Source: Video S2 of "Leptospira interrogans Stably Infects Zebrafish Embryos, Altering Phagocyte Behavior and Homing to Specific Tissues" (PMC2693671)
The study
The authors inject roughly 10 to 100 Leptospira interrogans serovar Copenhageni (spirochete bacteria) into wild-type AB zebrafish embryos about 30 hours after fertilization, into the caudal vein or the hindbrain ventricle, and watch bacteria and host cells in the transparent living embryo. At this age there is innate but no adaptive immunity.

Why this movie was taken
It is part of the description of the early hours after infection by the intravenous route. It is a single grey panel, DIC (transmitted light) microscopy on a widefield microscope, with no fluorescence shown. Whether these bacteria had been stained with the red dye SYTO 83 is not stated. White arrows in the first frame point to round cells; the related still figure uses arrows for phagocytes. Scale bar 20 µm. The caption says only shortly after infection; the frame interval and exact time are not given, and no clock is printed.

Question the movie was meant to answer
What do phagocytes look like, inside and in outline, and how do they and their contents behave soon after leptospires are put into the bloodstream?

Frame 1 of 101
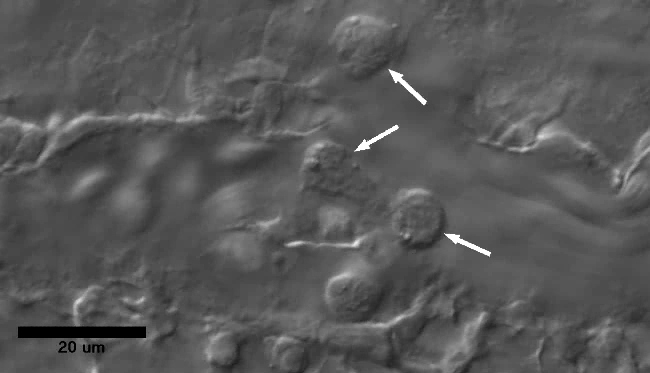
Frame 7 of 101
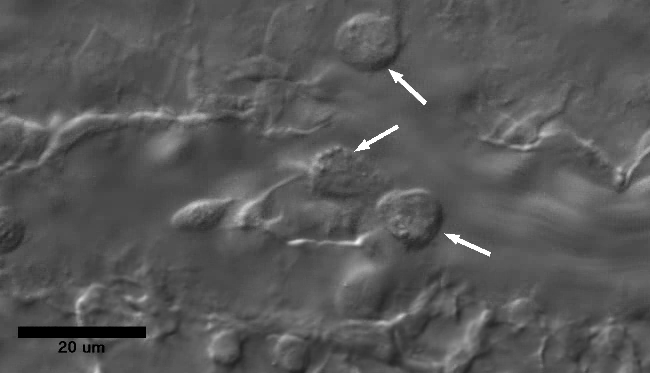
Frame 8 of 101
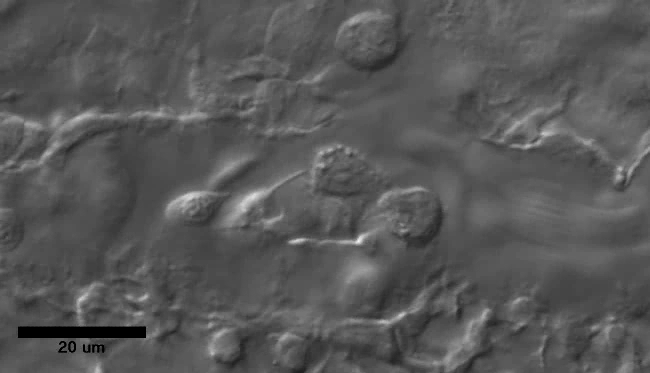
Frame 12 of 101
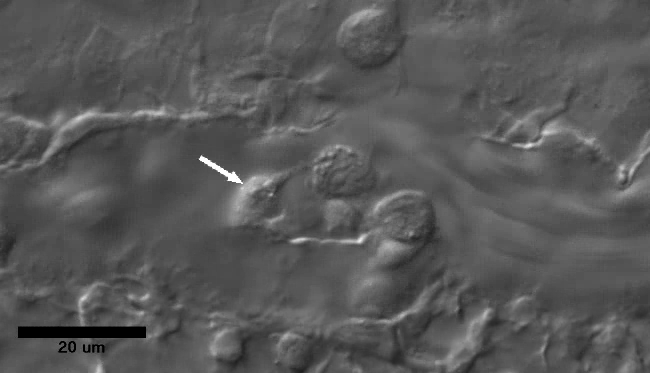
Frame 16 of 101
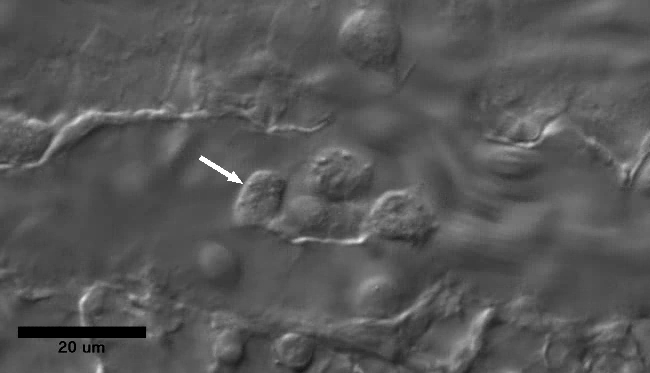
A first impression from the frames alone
A phagocyte cycles between a nearly invisible spread form and a domed granular form. Seen: in frame 1 only folds and a faint skirt lie where the arrowed cell later sits. A body with a strand gathers over frames 6-9 and is a sharp granular dome by 12-16. Around 63-66 the outline almost disappears, by 70-78 it is a dome again, and by 101 it is a faint sheet about 16 µm long. Inference: the cell alternates between a flattened state, hard to detect in DIC, and a contracted state. If so, counting round cells underestimates the phagocytes lining the vein, and apparent recruitment after infection could partly be resident cells rounding up. Arrival from another depth and focus shifts are the main alternatives; focus certainly contributes at 62-66.

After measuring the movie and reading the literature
Vein phagocyte fades, then rounds up again
One phagocyte on the wall of a zebrafish vein fades and then sharpens in one clear episode that microscope drift alone does not explain, but its neighbours vary about as much at other times and its height was never measured, so the film does not show cells hiding as flat sheets.

The claim needs a measurement of cell height, proof that the cell was present before frame 6, and an uninfected comparison. None can be had from this single-plane DIC movie, so flattening is untested.

Phagocytes lining the vein of a zebrafish embryo crawl, fold and extend. The first reader saw one switch between a nearly invisible flat form and a dome. Of the three faint stretches named, one is a clean fade and return; none is shown to be flattening.

At the start no sharp cell sits at the arrowed position, but a blurred rounded body lies just below it. Its brightness peak falls from about 25-30 to 4 grey levels over frames 1-8 while sharp texture beside it rises from 2.3 to 9.2. A cell moving into the focal plane is the simplest reading, though that the two bodies are one cell is inferred. Frame 1 is therefore not evidence for a flat form.

The middle episode is the best evidence. The cell is granular at 58-61, faint at 63-67 and domed by 70-72. I compared frames 63-67 with every focus-matched frame. The cell had over 1.3 times more contrast in the other frame in 13 of 16 pairs; each neighbour did so in 0 of 16. These pairs share frames and are not independent. Three pairs go against the claim: matched frames 58 and 59 are barely higher, and frame 40 is lower. Across all 124 matched pairs, the neighbours also change by more than 1.3 times in 28% and 23%, with nearly the same largest ratios. The septum also softens at 65-74. So this cell changed by itself in this episode, but by an amount its neighbours reach too.

At the end its outline weakens from 6.34 to 4.86 between frames 98 and 101 while the upper phagocyte does not fade. An arc reaches out to about 17 µm in all, but a compact granular body persists beneath at 97-99. Focus moved as well between 95 and 101. The cell is also soft at 34-40, which does not fit two neat forms.

In Video S4, neither of two vein cells vanishes in the frames viewed, although their contrast varies about 1.7-fold. The other three movies do not test the claim.

The paper uses this movie for moving vesicles, and Figure 1E shows rounded cells; neither figure treats shape cycling. Zebrafish embryo macrophages near a vein are already known to change between round and extended forms and between depths within minutes (PMC8115330). What remains is an ordinary behaviour, seen in one cell, with an untested caution about counting by DIC.

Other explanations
(a) True alternation between a nearly invisible flat sheet and a dome, about 10%. For: matched-focus rise from 65-67 to 70-75, oblique fold, arc with wide footprint at 94-101. Against: frames 1-6 look out of plane, the compact granular body persists under the arc at 97-99, matched frames 58 and 59 differ little from 63 and 64, the intermediate soft state at 34-40 does not fit two forms. Height test cannot be run.
(b) Focus, compression and passing blood cells alone, about 17%. For: septum softening at 65-74, r 0.82 from 95 to 101, and matched-pair changes over 1.3 times in 23-28% of pairs for the neighbours. Against: 0 of 16 pairs for either neighbour in the episode itself.
(c) The frame 6-12 cell is a newcomer from the blood and the blurred body is unrelated, about 8%. For: a red cell snags at the same strand in frames 4-9. Against: the body builds up over several frames, and no round phagocyte is seen arriving.

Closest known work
Nearest: PMC8115330 (opened by keyword passages). Zebrafish embryo macrophages near the cardinal vein, imaged by confocal with depth coding, pass through round, amoeboid, star-like and elongated shapes within about fifteen minutes and move between depths. Same: reversible shape and depth changes of embryonic macrophages beside a vein. Different: uninfected, trunk, outer side of the vein and between the vessels, membrane fluorescence. What is left as new: only the suggestion that such a cell in the lumen can be missed in DIC, which is untested here.
PMC9525399 (opened): mouse Kupffer cells in sinusoids, elongated with moving protrusions and a static body, round after colchicine. Different organ, species and cause.
PMC4802177 (opened): macrophages in the lumen of zebrafish vessels can be optically manipulated; no shape cycle in the passages returned.
PMC5717010 (opened): review; no match in the passages returned.
PMC8485030 (not opened, abstract only): monocytes crawling on the luminal endothelium.
Eight searches found no paper on DIC undercounting of vein phagocytes; this is a limited search.

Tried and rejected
My first argument from three hand-picked matched pairs was replaced by all 16 pairs and a comparison over 124 pairs for three cells; this weakened it. Whole-region texture area was rejected because red cells, the printed arrow and the septum dominate it. The first control disc on the right cell missed it after frame 95; discs followed by hand-read positions replaced it, though before frame 23 they are unreliable and not used, and at 35-40 the right disc catches only part of that cell. Left-wall and upper-region matching gave r of only 0.38-0.80, even for the pairs called matched, because flow and moving cells fill them; so focus matching rests on the bottom tissue and septum. Frame 1 as a spread cell was rejected because of the blurred body. Steady contrast of the S4 cells was rejected: they vary 1.7-fold, though none vanishes in the frames viewed.

